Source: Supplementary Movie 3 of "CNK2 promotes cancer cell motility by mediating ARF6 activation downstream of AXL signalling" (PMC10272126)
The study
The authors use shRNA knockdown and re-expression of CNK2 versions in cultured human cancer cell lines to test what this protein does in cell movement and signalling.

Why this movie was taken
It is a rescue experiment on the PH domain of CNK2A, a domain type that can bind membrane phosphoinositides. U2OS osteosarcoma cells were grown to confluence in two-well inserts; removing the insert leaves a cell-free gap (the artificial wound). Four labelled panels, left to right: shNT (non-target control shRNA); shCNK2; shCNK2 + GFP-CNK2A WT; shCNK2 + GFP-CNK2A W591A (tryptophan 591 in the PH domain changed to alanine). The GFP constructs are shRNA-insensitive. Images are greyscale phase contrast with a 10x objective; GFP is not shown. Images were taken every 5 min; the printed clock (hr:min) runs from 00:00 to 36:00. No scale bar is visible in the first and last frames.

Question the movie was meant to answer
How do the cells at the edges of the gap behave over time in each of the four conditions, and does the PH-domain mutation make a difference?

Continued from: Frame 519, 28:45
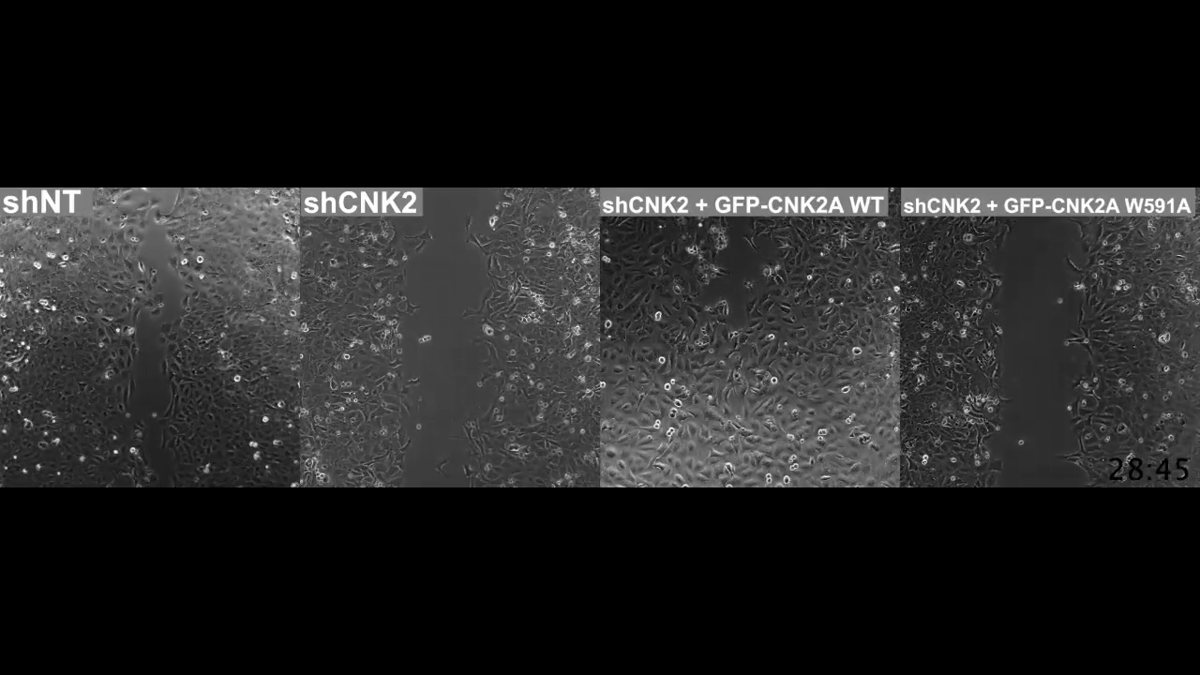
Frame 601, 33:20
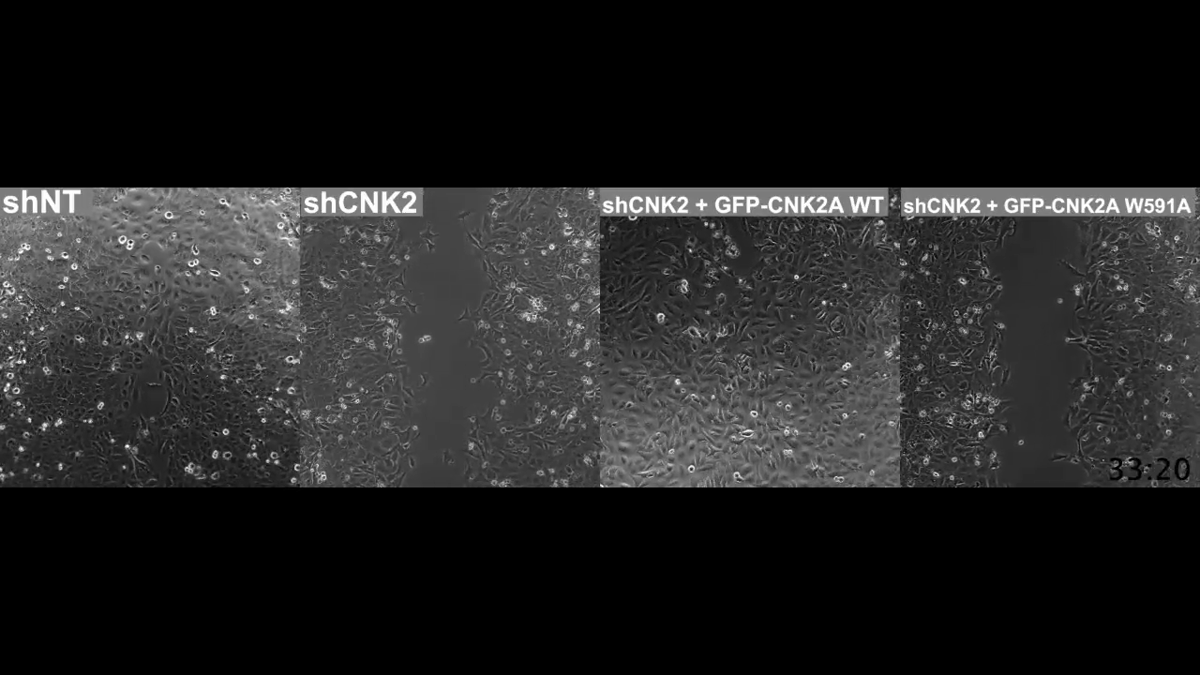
Both competent sheets now finish closing, by slightly different routes. In shNT, spindle cells from the two margins meet and interleave through the middle of the gap, leaving mainly a lower pocket and perhaps a small opening above. The stationary clump now lies among cells that have crawled past it. One elongated cell in the lower pocket lies parallel to the margin at 29:30–30:10, turns oblique by 31:05 and spans the opening crosswise by 33:20, probably by releasing some adhesions and protruding in a new direction. In the wild-type rescue, cells fill most of the last upper bay.

Division remains compatible with closure. Behind the shNT front, a sphere at 31:05 is a pair by 31:45 and flattened by 32:30, so its daughters rejoin the sheet within about 90 minutes.

shCNK2 and W591A edge cells still reshape and shift, but gain little ground. They are therefore not immobile; what they probably lack is persistent, directed advance. W591A still fails to restore closure, supporting a PH-domain requirement if its expression matches wild type.

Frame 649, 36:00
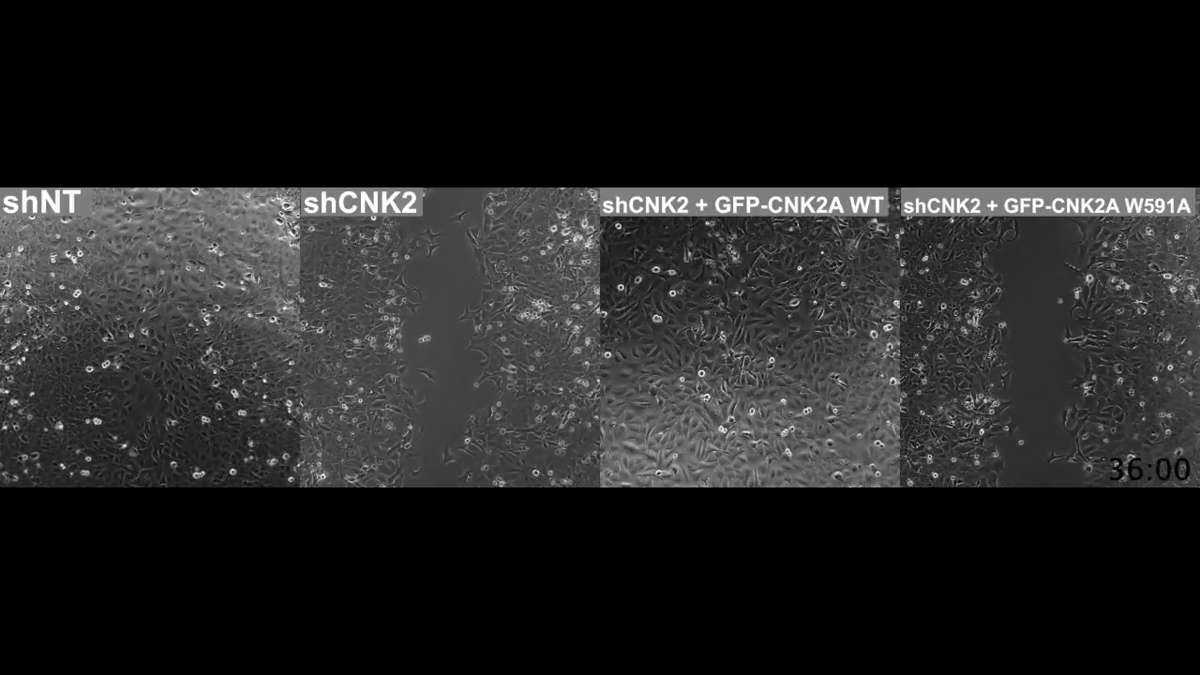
The shNT and wild-type rescue sheets complete closure or nearly so, while shCNK2 and W591A end with wide, continuous gaps. In shNT, the crosswise cell in the lower pocket tilts by 34:10 and is hard to tell from its neighbours by 34:40. The pocket then loses its sharp outline and holds a faint, very flat cell body by 36:00, probably as this cell and those around it spread and contact one another. Cells also cover the last wild-type bay.

At the open shCNK2 and W591A margins, many leading cells are star-shaped or spindly with thin, pointed processes and shift little, so what fails is probably productive, sustained protrusion.

Division continues in the closed shNT layer. One flat cell is contracting at 35:05, spherical by 35:35 and a pair by 36:00. Another is round by 34:10, paired by 34:40 and largely flattened by 35:35, so mitosis remains a brief pause.

Wild-type CNK2A therefore restores closure, which argues that the knockdown defect is specific, and W591A does not. This fits PH-dependent membrane recruitment supporting persistent migration. However, the movie shows neither CNK2A location nor phosphoinositide binding, so poor mutant folding or expression remains possible, and division was not blocked.

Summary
Loosely linked U2OS cells close the gap mainly by crawling. Edge cells probably repeat protrusion, adhesion and rear release, and followers fill the space behind them. All four gaps start similar in width (00:00). The wild-type rescue leads from the first hours, having lost over a third of its gap by 08:50. shNT and shCNK2 narrow at nearly the same pace until about 12:45, while W591A is slowest and advances almost only from one side. Between 12:45 and 17:15 shNT pulls away from shCNK2. The rescue closes unevenly, with leaders near contact by 22:30–23:25, merged sheets by 28:45 and its last bay filled between 33:20 and 36:00. shNT cells interleave by 33:20, and its gap is essentially closed at 36:00. shCNK2 narrows to roughly two-fifths and W591A to about half of the starting width, and both stay open from end to end. Cells round, split and re-spread throughout, mostly pausing one or two hours; division adds cells without directly advancing the front.

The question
The movie answers the question clearly at the level of cell behaviour, but only partly for mechanism. At 36:00, shNT and wild-type CNK2A cells have covered the gap, whereas shCNK2 and W591A cells leave similar wide gaps. So CNK2A restores closure, arguing against an off-target shRNA effect, and the W591A substitution abolishes most or all of that rescue. The companion movies agree. In Movie 1 the shCNK2 gap stays open to 36:00 and CNK2A closes it. In Movie 4, cells with added wild-type CNK2A nearly close by 08:00, whereas W591A cells keep pace only with uninfected ones, so the mutant lacks the gain without obviously poisoning migration. Loss of PH-dependent membrane binding would explain this, but GFP, expression level, protein folding and phosphoinositide binding are not shown, and this is one field per condition without quantification.

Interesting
First, the rescue outruns the control rather than matching it, here and in Movie 1. Since added CNK2A also speeds cells that were not knocked down (Movie 4), overexpression probably contributes, although this rescue sheet also starts sparser. I am moderately sure. Matching GFP-CNK2A to the endogenous level, at equal cell density, would test it.

Second, the knockdown deficit appears late here, but in Movie 1 shCNK2 already trails shNT by 08:50. The delay may therefore be field or density variation and not a sign that CNK2 only sustains movement; confidence in a late role is low. Tracking edge-cell speed and persistence across replicates, or depleting CNK2 acutely after closure begins, would test this.

Third, many late shCNK2 and W591A leaders carry thin, pointed processes. The study's supplement reports fewer fan-like lamellipodia and less active RAC1 after CNK2 knockdown, which would fit, but this magnification cannot resolve lamellipodia and open margins may simply show such cells longer. Higher-magnification imaging of edge protrusions with a RAC1 sensor in all four lines would separate these.

